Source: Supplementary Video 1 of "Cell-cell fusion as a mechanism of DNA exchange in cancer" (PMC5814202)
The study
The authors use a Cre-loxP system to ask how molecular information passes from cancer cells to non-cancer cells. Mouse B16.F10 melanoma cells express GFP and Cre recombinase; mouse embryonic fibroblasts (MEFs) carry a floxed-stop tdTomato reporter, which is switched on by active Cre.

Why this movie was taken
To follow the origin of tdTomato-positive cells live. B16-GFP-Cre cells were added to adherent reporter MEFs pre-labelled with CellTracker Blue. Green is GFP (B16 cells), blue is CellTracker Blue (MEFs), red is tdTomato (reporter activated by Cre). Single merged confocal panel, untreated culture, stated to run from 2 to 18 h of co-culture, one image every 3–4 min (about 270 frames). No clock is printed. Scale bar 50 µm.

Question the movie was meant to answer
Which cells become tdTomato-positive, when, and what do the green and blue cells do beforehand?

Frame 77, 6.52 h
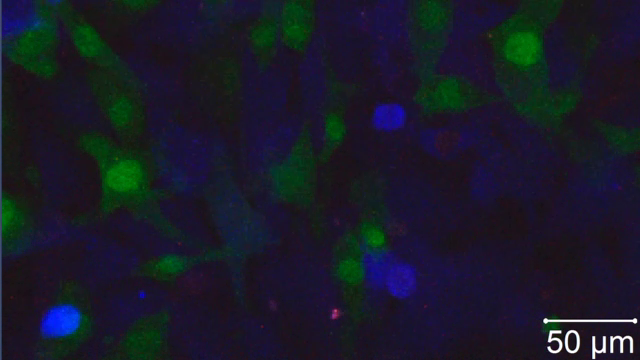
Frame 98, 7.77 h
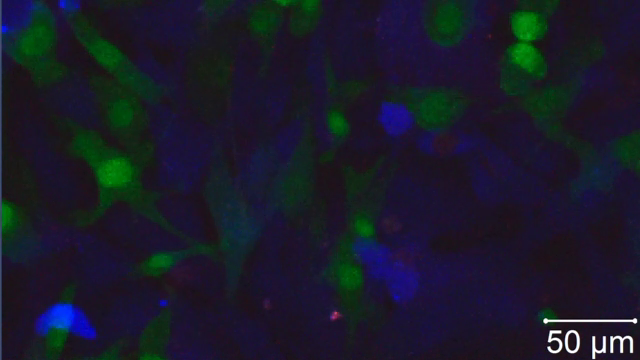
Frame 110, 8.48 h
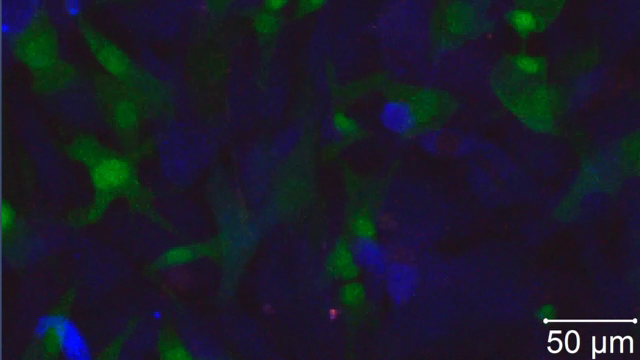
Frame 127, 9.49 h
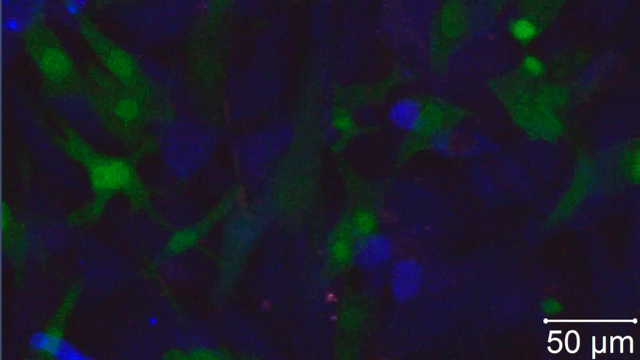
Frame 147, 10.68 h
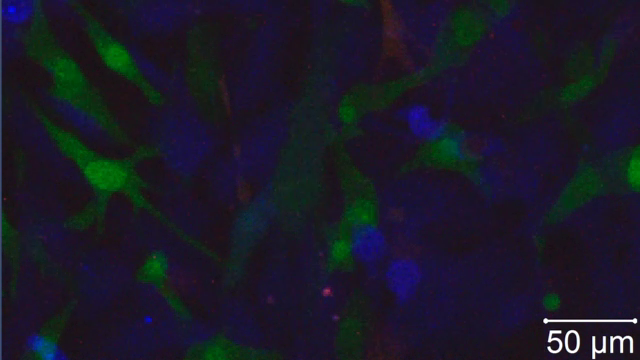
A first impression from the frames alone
The hybrid stays two-lobed and dye-patterned for hours after its GFP has mixed. Seen: GFP nearly evens out within about half an hour, but two lobes persist until about 10-11 h and form one body by about 12-14 h. CellTracker never evens out. It ends in a central oval, with GFP and tdTomato strongest about 15 µm farther along. Known: CellTracker products are partly protein-bound, and GFP can concentrate in nuclei. Inference: soluble mixing, merging of structured cytoplasm and nuclear positioning may be three separate stages, with parental nuclei staying distinct side by side. Thickness differences or an overlying MEF could mimic the oval.

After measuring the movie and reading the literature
Blue dye stays in one nucleus-sized body
After one melanoma cell fused with a fibroblast, green protein spread within about an hour, but a nucleus-sized body from the fibroblast side stayed bluer than its surroundings for hours and moved through the bridge into the joined cell; whether it is the fibroblast nucleus is likely but untested.

The tests that would settle this (nuclear stain, z-stack, bleaching the blue body) cannot be run on these files. What follows is what one fusion, and one older hybrid in another movie, show.

GFP crosses abruptly from melanoma cell to fibroblast: the lobe ratio goes from 0.09 at 6.34 h to 0.50 at 6.58 h, 0.81 at 7.06 h and about 1.0 at 8.5 h. Two lobes with a neck remain to about 10.7 h and become one body by 12-13.7 h. The paper already reports the GFP transfer, the hours of connection and joining by 12:50 h, with stills in Figure 3C.

The retrieved text does not discuss the blue dye. A compact blue body, present in the fibroblast before fusion, moves through the neck at about 10-11.3 h and ends in the joined cell. It is bluer than its surroundings at 86 of 86 points of a track seeded by eye, by 33% after 13.8 h; random places gave -1.0 ± 2.7, though they were not selected for local maxima as the track was. Unguided trackers failed in opposite halves. Some dye may also have mixed: lobe blue changed from about 59 versus 14 to 53 versus 28 during fusion, partly confounded by display crosstalk. So 'never evens out' holds for the compact body, not necessarily for all the dye.

In s005, one tdTomato-positive cell has two round bodies: a large GFP-rich one with nucleolus-like holes, and a smaller one 1.49-1.76 times bluer than nearby cytoplasm at 16 of 16 printed points, 18.4-33.5 h. This supports a dye-marked fibroblast nucleus, although parental origin was not filmed. s003 and s004 were unresolved; s006 has no dye.

Side-by-side nuclei in Video 1 are not proven. The blue body came within 4-5 µm of the GFP focus at 13-14 h, a GFP tracker landed on the blue body itself, and the two then separated to about 11-16 µm. Overlap in depth or a single nucleus could do this.

An overlying fibroblast is unlikely, since the body travels within the hybrid outline, but not excluded. Thickness alone and crosstalk fit poorly. Dye in perinuclear structures remains possible.

The observation stands; the nuclear reading is likely but untested; three separate mechanistic stages are untested. The nearest outside paper opened, PMC4926360, already has CellTracker-labelled melanoma-fibroblast hybrids with one or two nuclei. What is left is a modest case: unequal dye in a nucleus-like body in two hybrids, with movement followed in one.

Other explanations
1. Separate dye-rich MEF above or below (0.12). For: blue MEFs lie throughout the field and there is no z-stack. Against: the body starts in the MEF lobe, moves within the hybrid, ends inside its outline; in s005 the blue body also has a GFP outline.
2. Perinuclear cytoplasm or organelles rather than nucleus (0.2). For: the dye labels many proteins. Against: smooth round outline, clearest in s005. Not excluded.
3. Thickness alone (0.05). For: in Video 1 green is also raised at the blue body in 16 of 18 printed points. Against: blue peak is about 11 µm from GFP and tdTomato peaks; in s005 the bluest body is not the brightest in GFP.
4. Colour crosstalk or codec (0.05 for the body itself). Green clearly suppresses red and perhaps blue on display. At the blue body green is usually higher, so suppression would weaken it, but in 2 of 18 points (f148, f168) green is lower, by 1.1 or less, too little for a +9 contrast. Crosstalk may exaggerate the blue dip in GFP-rich parts, and strong blue may lower red in s005.
5. Only one nucleus in the Video 1 hybrid, or a fused nucleus (not excluded): see the coincidence of foci at 13-14 h.

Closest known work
PMC5814202 (passages and Figure 3 opened): same fusion; reports fast GFP mixing and slow joining. Left over: uneven CellTracker and its moving compact body.
PMC4926360 (passages opened), nearest outside paper: CellTracker-labelled human melanoma cells and fibroblasts fuse; hybrids contain one or two nuclei; confocal 3D reconstruction; hourly live imaging, with a monocyte fusion described. Same: melanoma-fibroblast hybrids, CellTracker, binucleate state. Differs: passages read do not follow a dye-marked nucleus-like body through merger.
Abstract only: PMC4514791, heterokaryons keep two distinct nuclei. PMC2788420, foreign nuclei in myotubes bind centrosome proteins. PMC6095493, histone H1 exchanges between nuclei in fungal heterokaryons, a contrast.
What remains as new is small: unequal CellTracker marking of one nucleus-like body in two hybrids, with relocation seen in one.

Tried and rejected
Unguided forward tracking (lost after about f150) and backward tracking (stuck before about f154), replaced by a guided track. Whole-field registration after f170 (meaningless). A first blue display was too dark to use. A GFP-focus tracker in Video 1 jumped onto the blue body, so nuclear separations there are not reliable. s003 and s004 were inspected for the same body and were inconclusive. An earlier wording of 1.6-1.8 fold for s005 is corrected to 1.49-1.76 from the a check table. Literature searches gave no direct precedent in the open set; microtubule-driven nuclear centring in myotubes is recalled, not found.

